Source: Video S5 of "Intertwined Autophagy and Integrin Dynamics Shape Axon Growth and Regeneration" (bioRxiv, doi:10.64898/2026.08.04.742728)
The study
The authors culture dorsal root ganglion (DRG) explants from adult mice for three days on laminin and film vesicles in the axons, uninjured, after cutting, or under drugs. The mice carry a tandem RFP/EGFP-LC3B reporter: autophagosomes show both colours, autolysosomes only red. In some recordings β1 integrin is labelled with a far-red antibody.

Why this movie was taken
It belongs to the description of uninjured, untreated axons. Axons were imaged in two sessions 2 h apart and classed as growing or static; arrows labelled GROWING and STATIC mark one of each. Analysis covered about the last 100 µm of the axon. The movie is one inverted greyscale panel (dark is signal), probably the RFP channel (LC3 vesicles), though the channel and which session is shown are not stated. Spinning disk confocal, 63× objective, 1 frame per second for 2 min; printed clock 00:00 to 01:59 (min:s). Scale bar 25 µm.

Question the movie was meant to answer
How do labelled vesicles behave in the distal part of a growing and a static axon, and is there any difference between them?

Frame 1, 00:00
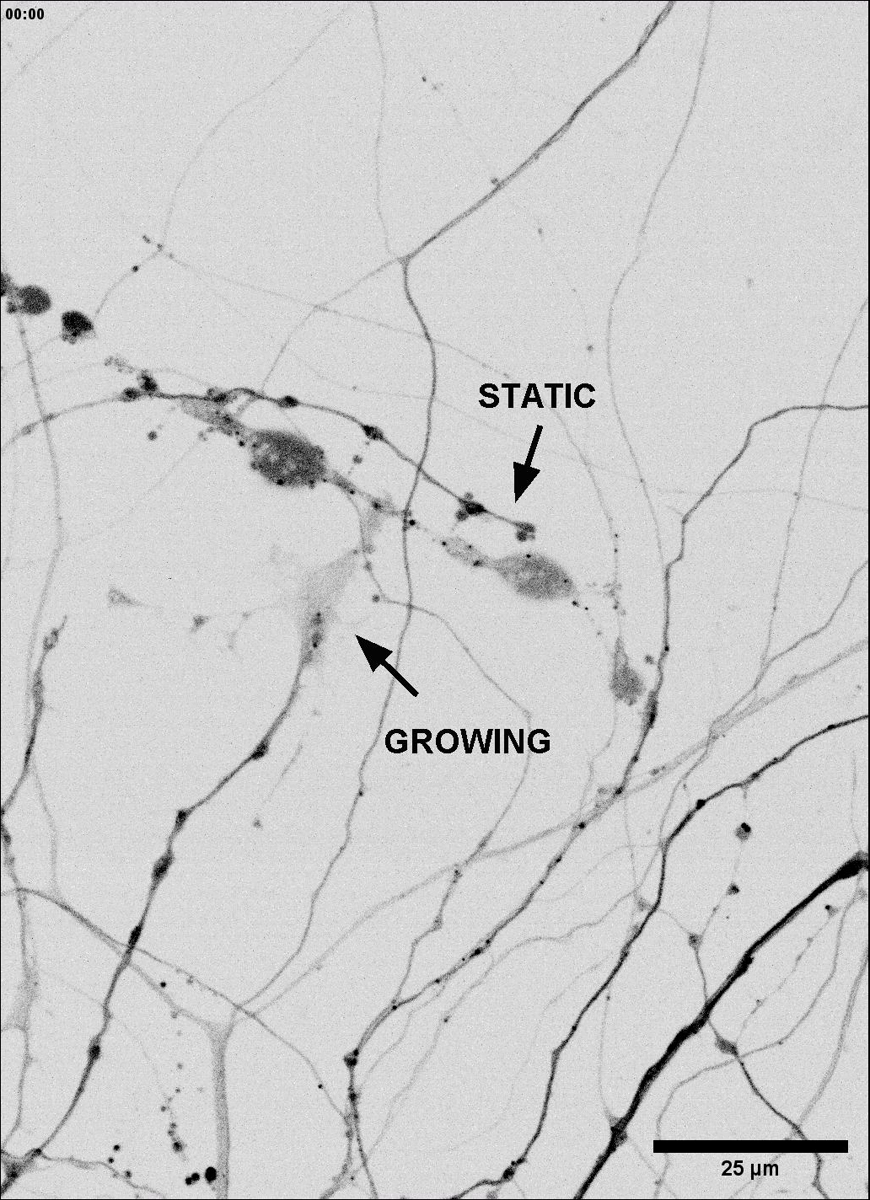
These sensory axons, regrowing on laminin from an adult mouse ganglion, must supply their tips with membrane and adhesion receptors while clearing worn components. In neurons generally, autophagosomes often form near the axon end, acquire lipidated LC3, and are carried by dynein toward the cell body, fusing with lysosomes on the way. RFP survives that acidification and EGFP does not, so if this is the RFP channel, both autophagosomes and autolysosomes are visible but cannot be told apart. Unlipidated LC3 also fills the cytoplasm, which is probably why whole axons are outlined. The test is whether vesicle traffic differs between a tip that advances and one that has stopped.

The growing axon ends in a faint, spread growth cone roughly 15 µm long, with a few dense LC3 spots at its neck and varicosities along the shaft. The static axon has no spread cone; it ends in a knot about 2–3 µm across, with another lumpy cluster just behind. These clumps may be grouped vesicles or swellings packed with reporter. The plump spindle-shaped bodies nearby are probably reporter-expressing glia, with puncta of their own. One frame cannot show vesicle movement, and the growth labels rest on the 2 h comparison.

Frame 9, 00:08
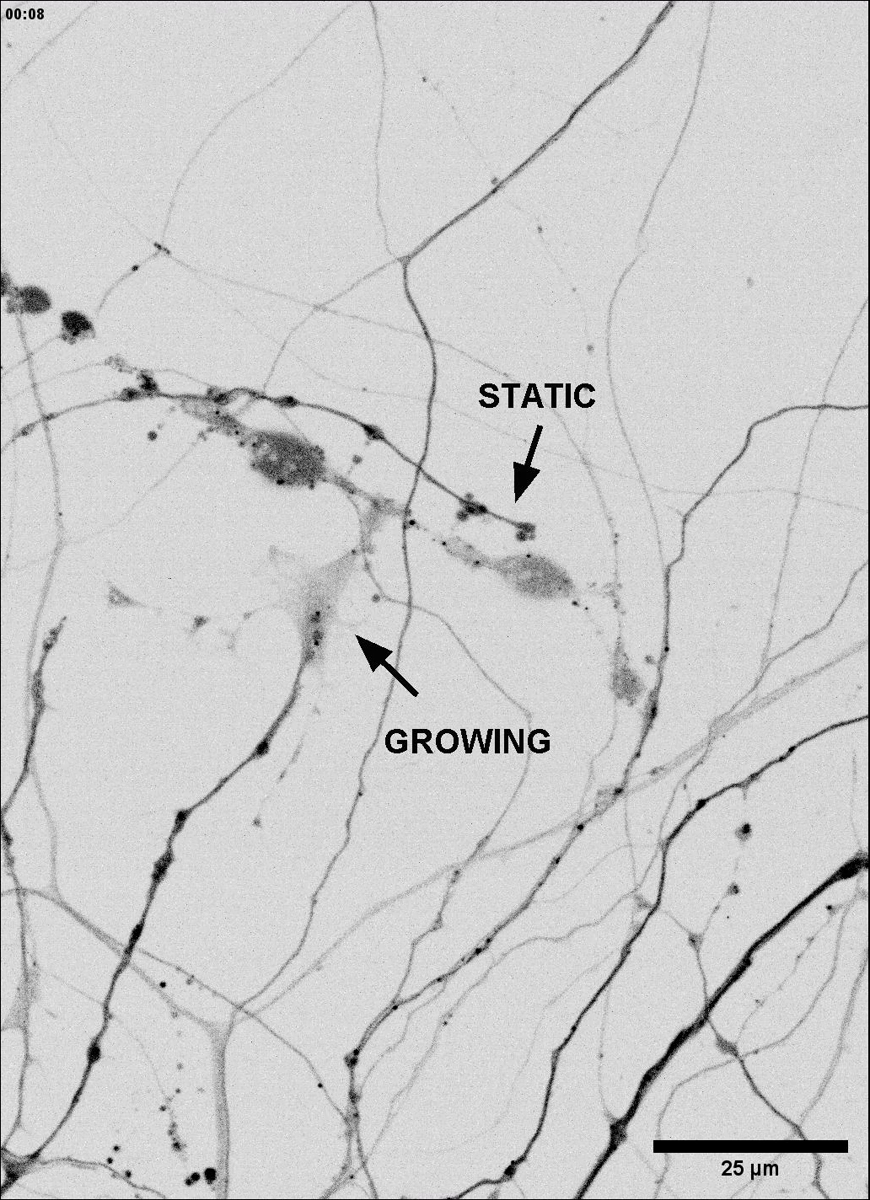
Neither labelled axon makes a fast LC3 vesicle run in these 8 s, but the growing axon's shaft is not quite still. Sustained dynein-driven runs in other neurons commonly cover about 0.5–1 µm per second, so one lasting the whole interval would have shifted a vesicle several micrometres. In the growing axon, the dense spots at the growth-cone neck shift only a few tenths of a micrometre, probably confined by the local cytoskeleton or pausing. The swelling nearest the neck shifts just under 1 µm tipward, and a small punctum about 70 µm behind the neck creeps about 1 µm away from the tip, so some cargo is loosely held.

The static axon keeps its end knot, the lumpy cluster behind it and its shaft varicosities in place. The growth cone looks slightly denser at the end, but so do neighbouring axons, so this is not evidence of LC3 recruitment or advance.

On a thin neighbouring neurite, a pair of puncta advances over 2 µm and reaches the point where neurites meet, so motor transport is working in this culture. So far the difference between the labelled axons is slight.

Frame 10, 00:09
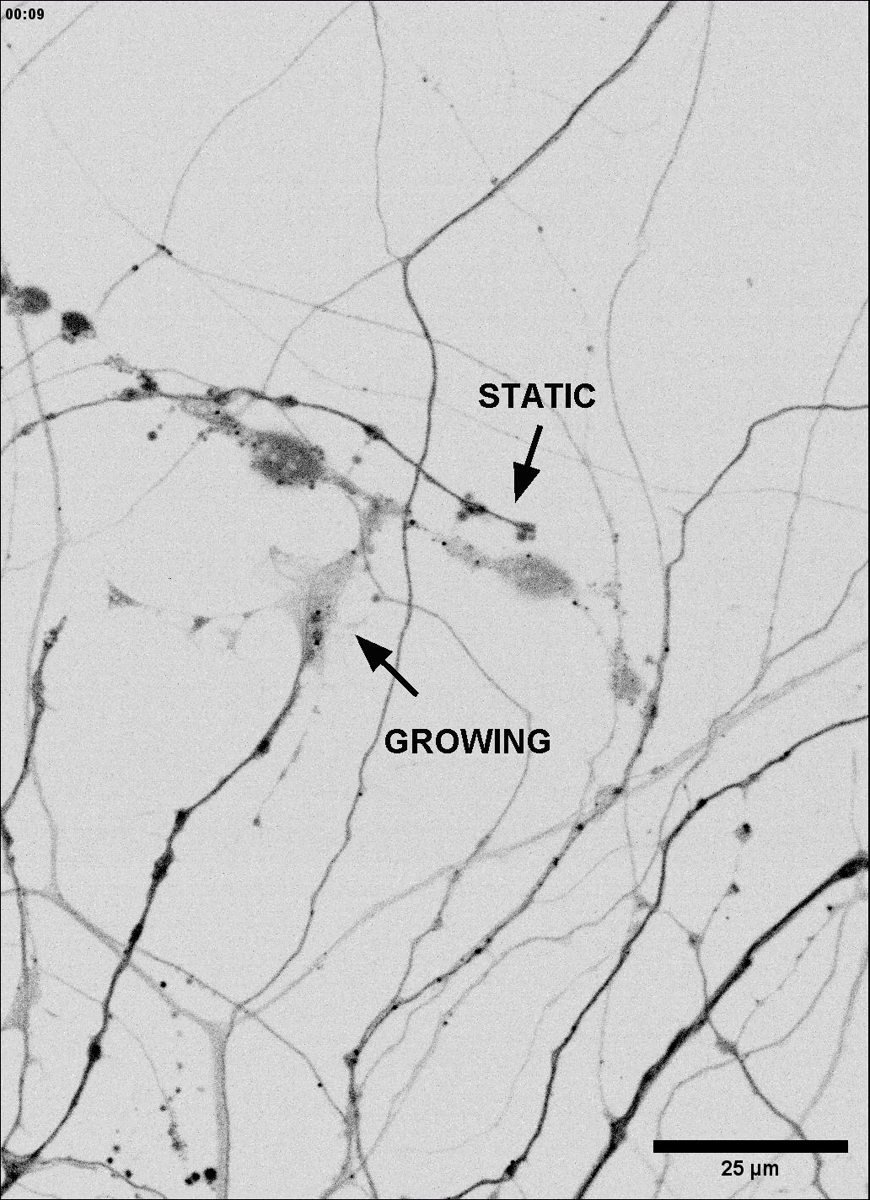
Both tips keep their LC3-positive material over this second, while small cargo elsewhere moves slightly. In the growing axon, the LC3-dense spots at the growth-cone neck keep their spacing and shift by no more than about 0.2 µm, less than a vesicle moving at typical dynein speeds would cover in a second. They may be tethered, paused or held back by the crowded cytoskeleton at the neck, but one second cannot separate these. About 70 µm behind the neck, the small punctum that was creeping away from the tip shifts another 0.4 µm or so, a hint that it is being pulled.

The static axon's end knot and the cluster behind it stay put. The thin margin of the growth cone is slightly better outlined, especially its side lobe. That could be a small membrane ruffle, but other structures sharpen slightly too, so a focus shift is just as likely and it does not show advance. One second is too short to distinguish the two axons by transport.

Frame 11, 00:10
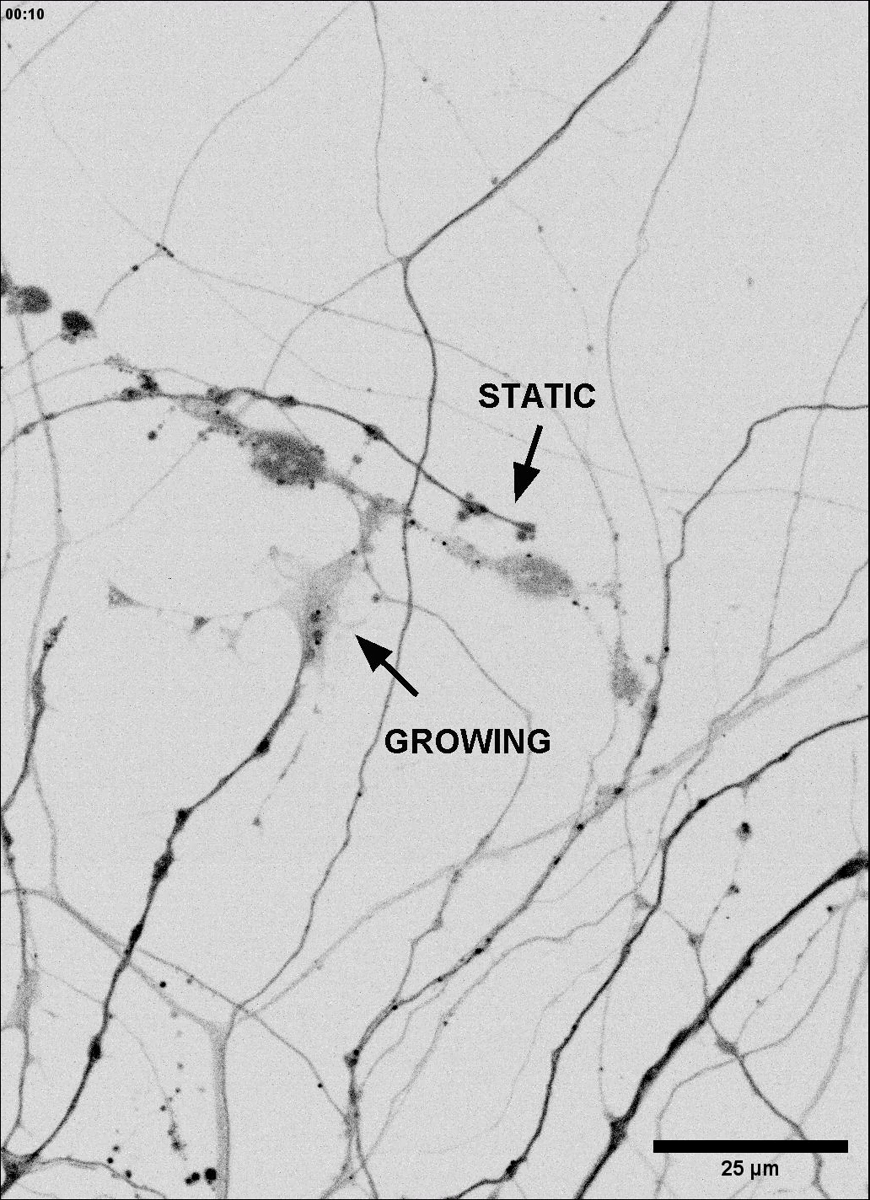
A small LC3 punctum on the growing axon's shaft, about 70 µm behind the neck, keeps stepping away from the tip, by roughly 0.6 µm in this second. That is within the range of a dynein-driven run toward the cell body, though it is one dim spot. Neither tip itself starts a run. The dense spots at the growth-cone neck keep their order and spacing, and the static axon's end knot and lumpy cluster hold their outlines. Vesicles paused between motor-driven runs would look the same as vesicles that are tethered, so this is too short to call them immobile.

In the growing axon's thin margin, the side lobe that looked better defined a second ago is now paler inside, leaving mostly its edge. Actin-driven ruffling or thinning of the lamella could do this, but so could a slight focus change in such a faint sheet. It is not evidence of advance, and it weakens the earlier hint of a lasting ruffle.

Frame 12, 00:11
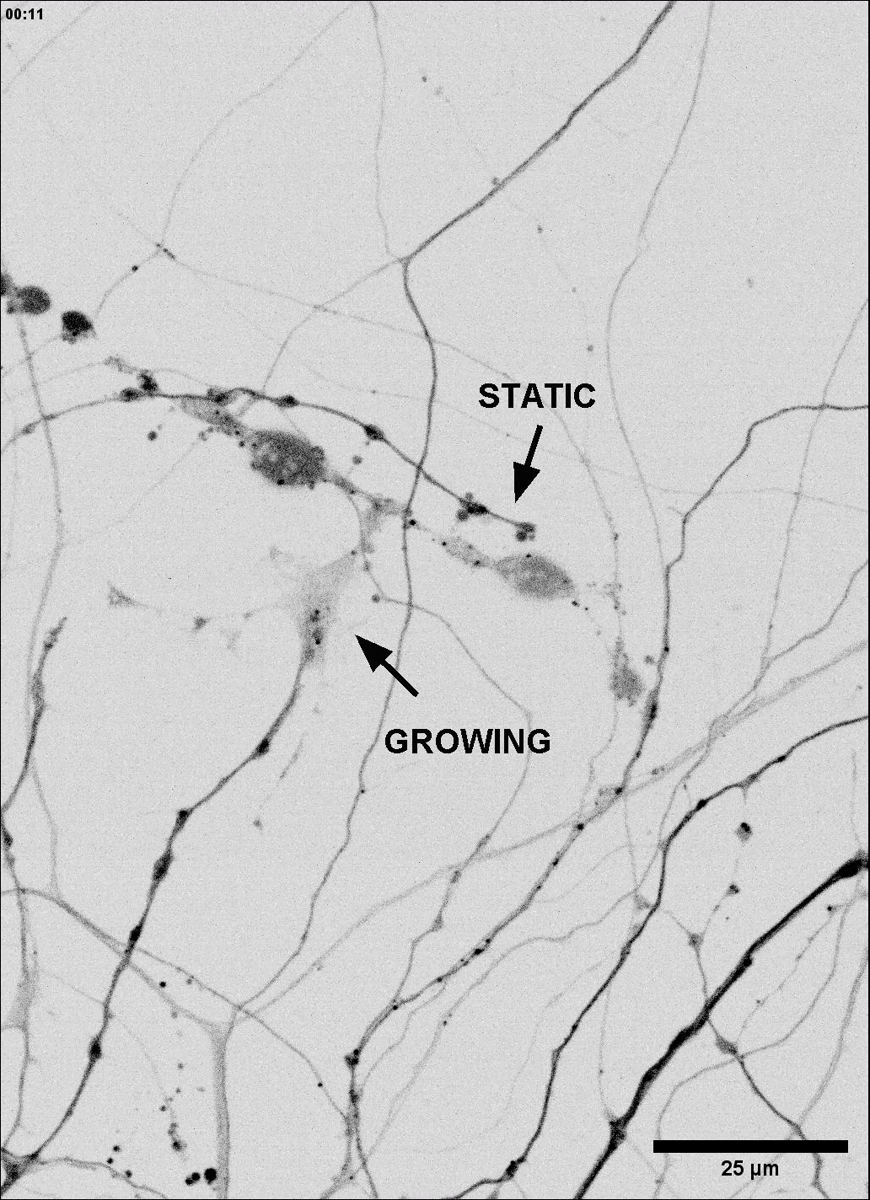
The growing axon transports a small LC3 punctum toward the cell body: about 70 µm behind the neck, it moves almost 1 µm farther from the tip in this second. Retrograde travel over several consecutive seconds fits dynein pulling a single small vesicle, and the static axon shows nothing like it. At the tips the cargo stays. The growing axon's neck spots shift by no more than a few tenths of a micrometre, and the static axon keeps both its end knot and the lumpy cluster behind it.

The growing axon's thin lamella and side lobe have faded, and the faint loop beside the neck is almost lost. Rapid retraction could do this, but faint neurites elsewhere fade too while puncta on the nearby presumed glial bodies sharpen, so a focal shift away from the thin, substrate-hugging membrane is more likely. This makes focus the better explanation for the earlier lobe changes as well, rather than ruffling. The growth cone's main outline persists, with no convincing advance or collapse.

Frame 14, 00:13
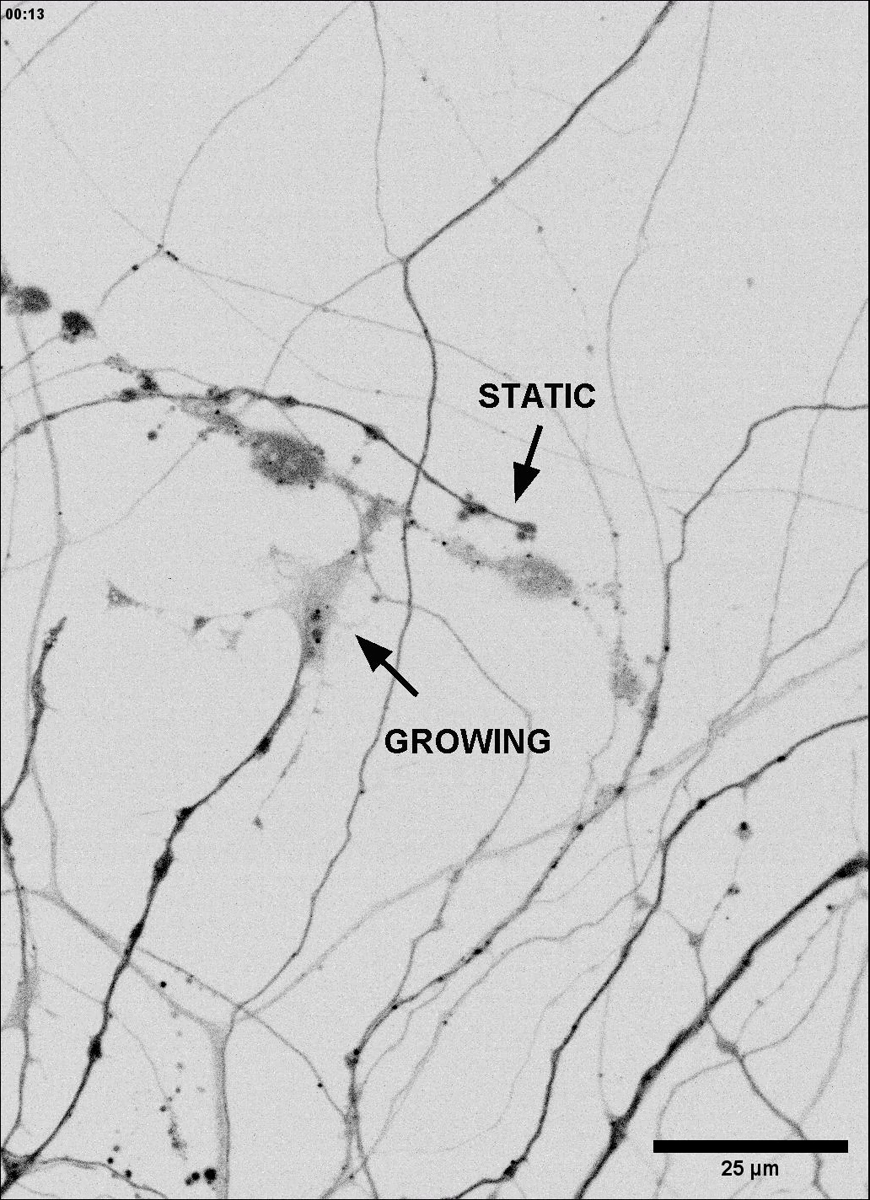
The growing axon's thin lamella was not withdrawn. Over two seconds its side lobe, the faint loop beside the neck and the fine thread running sideways to small triangular expansions all reappear in their former places. Thin neurites elsewhere also sharpen, while the thicker presumed glial bodies soften, so the focal plane has returned toward the laminin surface. This strengthens focus as the explanation for the earlier fading. A flat, spread cone is what laminin adhesion would be expected to produce, though no adhesion marker is visible here.

The LC3-dense spots at the cone's neck keep their order and spacing to within a few tenths of a micrometre. A faint extra punctum beside the uppermost one could simply have come into focus, so it is not evidence of a newly formed autophagosome. The static axon's end knot and lumpy cluster also hold position. The small punctum far back on the growing shaft slows, moving only about 0.3 µm, as a vesicle pausing between motor steps would. Neither tip itself has visibly sent a vesicle up its shaft.

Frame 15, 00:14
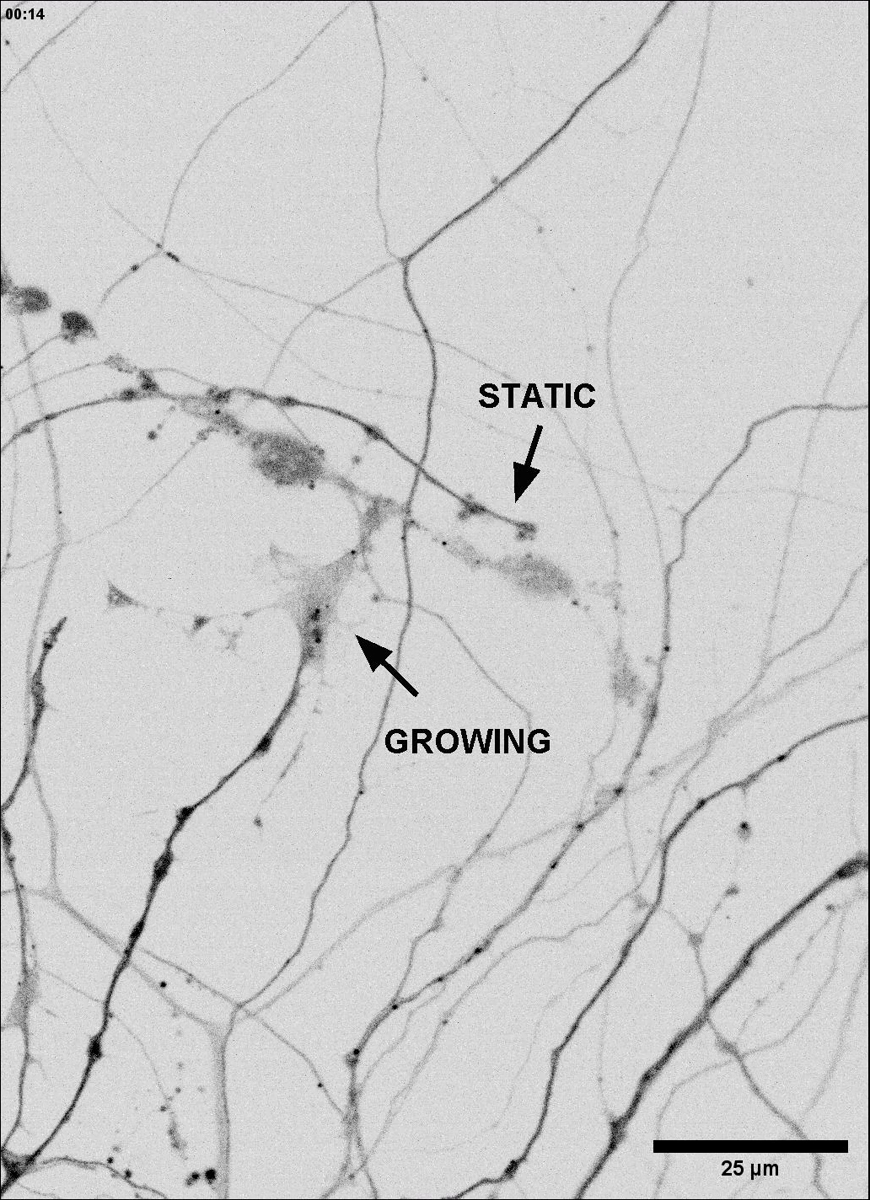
The small LC3 punctum on the growing axon's shaft, now nearly 75 µm behind the neck, moves on by about 0.6 µm away from the tip after its brief pause, while both tips keep their cargo. The LC3-dense spots at the growth-cone neck keep their order and stay within about 0.2 µm of their positions. The small extra punctum beside the uppermost spot is still there in the same place, so it is probably a real, dim LC3 structure rather than noise. Its persistence still does not show that an autophagosome formed there, since it may simply have come into focus.

The cone's lamella, side lobe and sideways thread also remain, which fits an attached, spread membrane seen near the laminin surface, while the puncta on the presumed glial body soften further as focus stays low. The static axon's end knot, lumpy cluster and shaft varicosities hold position. Stop-and-go retrograde movement in the growing shaft is the first hint of a difference, from one dim vesicle.

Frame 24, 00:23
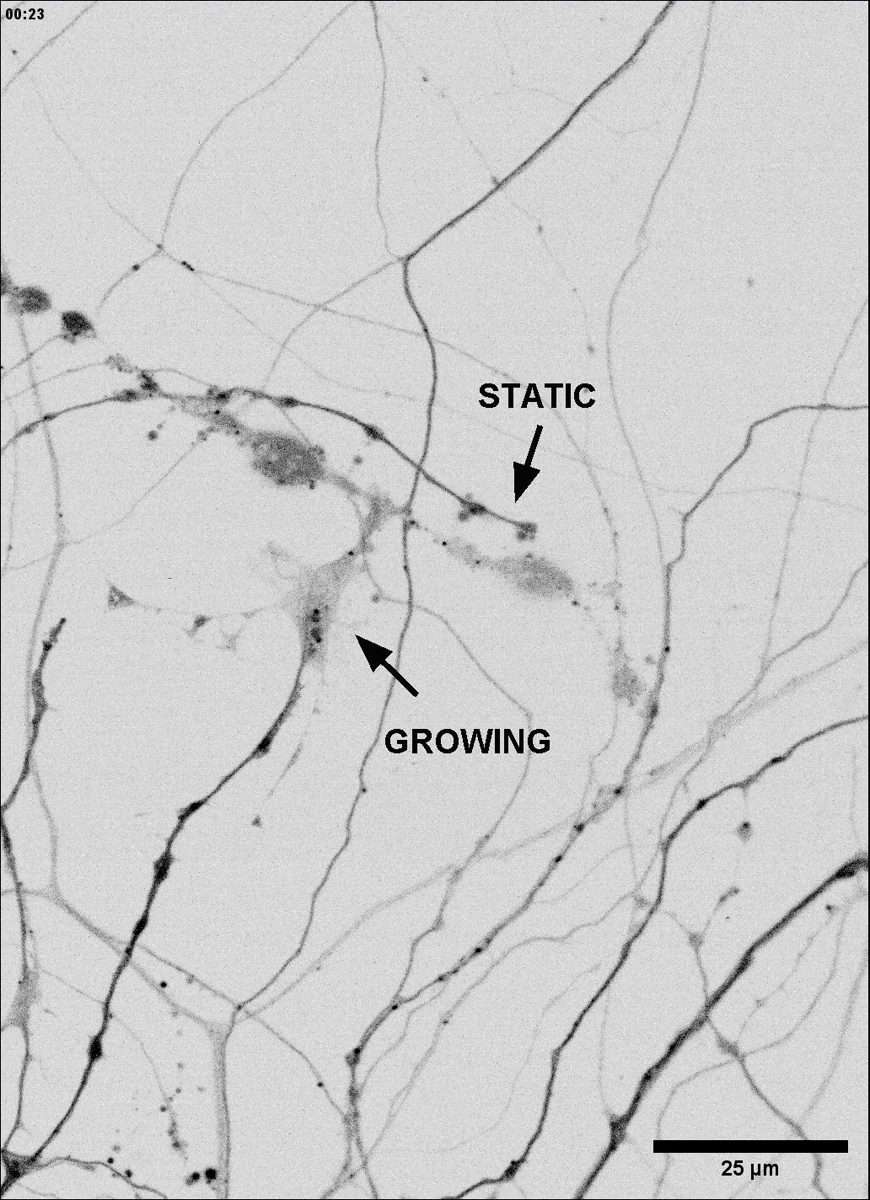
Small LC3 vesicles move in the growing axon and in a neighbouring neurite, while both tips hold their material. In the growing axon, the small punctum more than 70 µm behind the neck moves about 2 µm farther from the tip over the first few seconds, then pauses, as intermittent dynein pulling would produce. Two dense shaft bodies, at the bend about 30 µm behind the neck and some 20 µm farther back, shift about 1 µm tipward instead. Shifts along the shaft in opposite directions are not what refocusing would give, so the swellings seem to hold mobile cargo. The neck spots rearrange by only a few tenths of a micrometre.

On the thin neighbouring neurite, the close pair of puncta, now past the point where neurites meet, shifts about 2 µm in 9 s. Farther along the same process, a faint vesicle runs about 4 µm toward the pair in the first 4 s, near 1 µm per second. Both directions are therefore in use there, probably by dynein and kinesin, although which is which cannot be read.

The static axon's end knot and lumpy cluster persist in place. Neither tip has clearly exported a vesicle, but the growing shaft looks livelier.

